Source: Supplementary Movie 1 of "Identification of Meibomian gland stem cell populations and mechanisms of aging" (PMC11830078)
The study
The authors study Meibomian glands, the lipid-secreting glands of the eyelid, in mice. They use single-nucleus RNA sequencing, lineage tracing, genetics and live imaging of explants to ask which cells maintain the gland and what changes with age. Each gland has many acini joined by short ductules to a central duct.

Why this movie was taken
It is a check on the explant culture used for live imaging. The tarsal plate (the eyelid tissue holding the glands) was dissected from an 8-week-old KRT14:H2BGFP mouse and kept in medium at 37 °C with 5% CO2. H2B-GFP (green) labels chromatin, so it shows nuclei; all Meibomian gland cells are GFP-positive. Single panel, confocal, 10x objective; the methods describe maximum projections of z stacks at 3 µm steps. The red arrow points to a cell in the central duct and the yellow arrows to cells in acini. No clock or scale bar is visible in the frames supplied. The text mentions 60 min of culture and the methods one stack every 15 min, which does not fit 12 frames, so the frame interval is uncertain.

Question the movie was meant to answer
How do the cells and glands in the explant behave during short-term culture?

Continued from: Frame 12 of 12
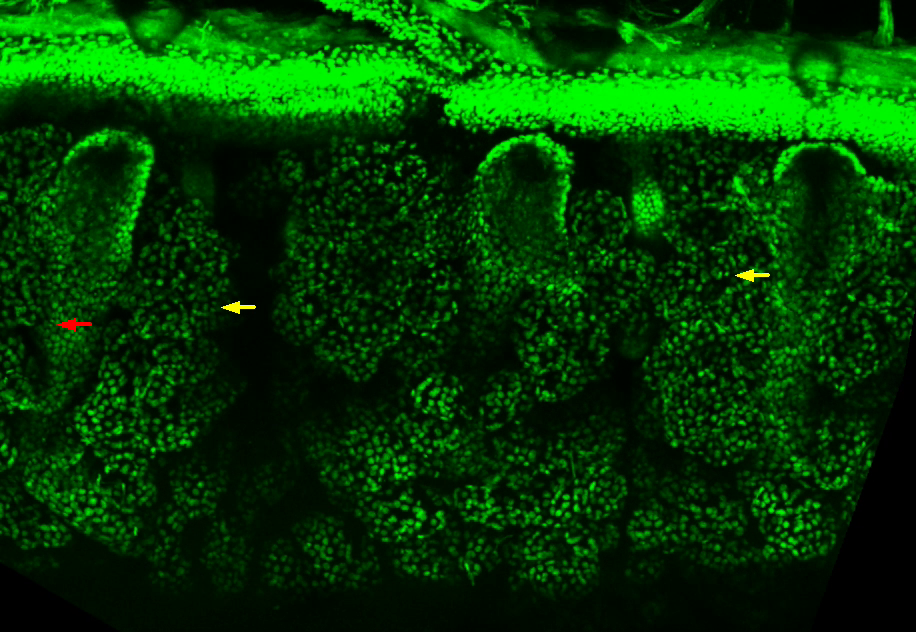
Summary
Meibomian glands coat the tear film with lipid. In work on these and sebaceous glands, basal acinar cells divide, and their daughters fill with lipid and break down, so secretion consumes whole cells (PMC10047716). Ductules carry the product to a stratified central duct opening at the lid margin. KRT14-driven H2B-GFP lets us follow nuclei here, but not lipid.

The frame interval is uncertain, so times are frame numbers. The marked cells divide. The right acinar cell holds a chromatin plate through frames 3–8, and both marked acinar cells split their chromatin into two masses at frame 9, which move about 0.8–0.9 of a nuclear width apart by frame 10 and stay apart. The marked duct cell's plate is steady in frames 1–4, turns by about 90 degrees over frames 5–7, and probably splits at frame 12. From frame 5, dark-edged outlines emerge near the duct ends and move outward across the lid margin, with later ones following at the middle and right ducts. The ducts and acini keep their outlines. The whole explant drifts by roughly a nucleus's width in total, only slightly more on the left. Near-wall nuclei at all three duct ends fade from the first few frames while the rims persist.

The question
The glands stay intact in short-term culture, their cells complete chromosome segregation in acini and probably in the duct, and droplets leave along the duct exits. Frames 8–10 show the acinar divisions best, frames 11–12 the duct cell, and frames 4–12 the droplets. The movie therefore answers the question well for structure, proliferation and release. The movie's legend likewise names the marked cells as dividing and the droplets as meibum. The frames cannot show whether that lipid was newly made, because nothing reports its synthesis and lipid is unlabelled. Three chosen cells give no division rate. If the 12 frames span the stated 60 min, the interval is about 5 min, but no clock confirms it.

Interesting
First, the duct cell's plate turns by about 90 degrees before it appears to split. This may be spindle rotation that sets whether daughters stay in the basal layer, as proposed in mouse epidermis (PMC6959978), or the cell tipping within its layer. My confidence is moderate, since the nucleus is dim and only frame 12 shows two spots. Faster z stacks with membrane and spindle markers would separate these.

Second, droplets emerge at all three ducts within about one frame of each other. Squeezing of stored meibum by tissue relaxation, warming to 37 °C that softens it, or residual muscle contraction could each act on all the glands together. I am fairly confident that it is meibum, but not of the force. A neutral-lipid dye, temperature steps and muscle relaxants would test this.

Third, near-wall duct nuclei fade while the rims, and the tissue beyond the lid margin, hold their brightness better, so uniform bleaching is a poor explanation. A depth shift is my favoured reading, with moderate confidence. The ducts could also sag as they empty, because the fading overlaps the droplets' release, although it starts before any droplet is visible. Deeper z stacks with a membrane marker and a death dye would distinguish sagging, focus drift and cell loss.

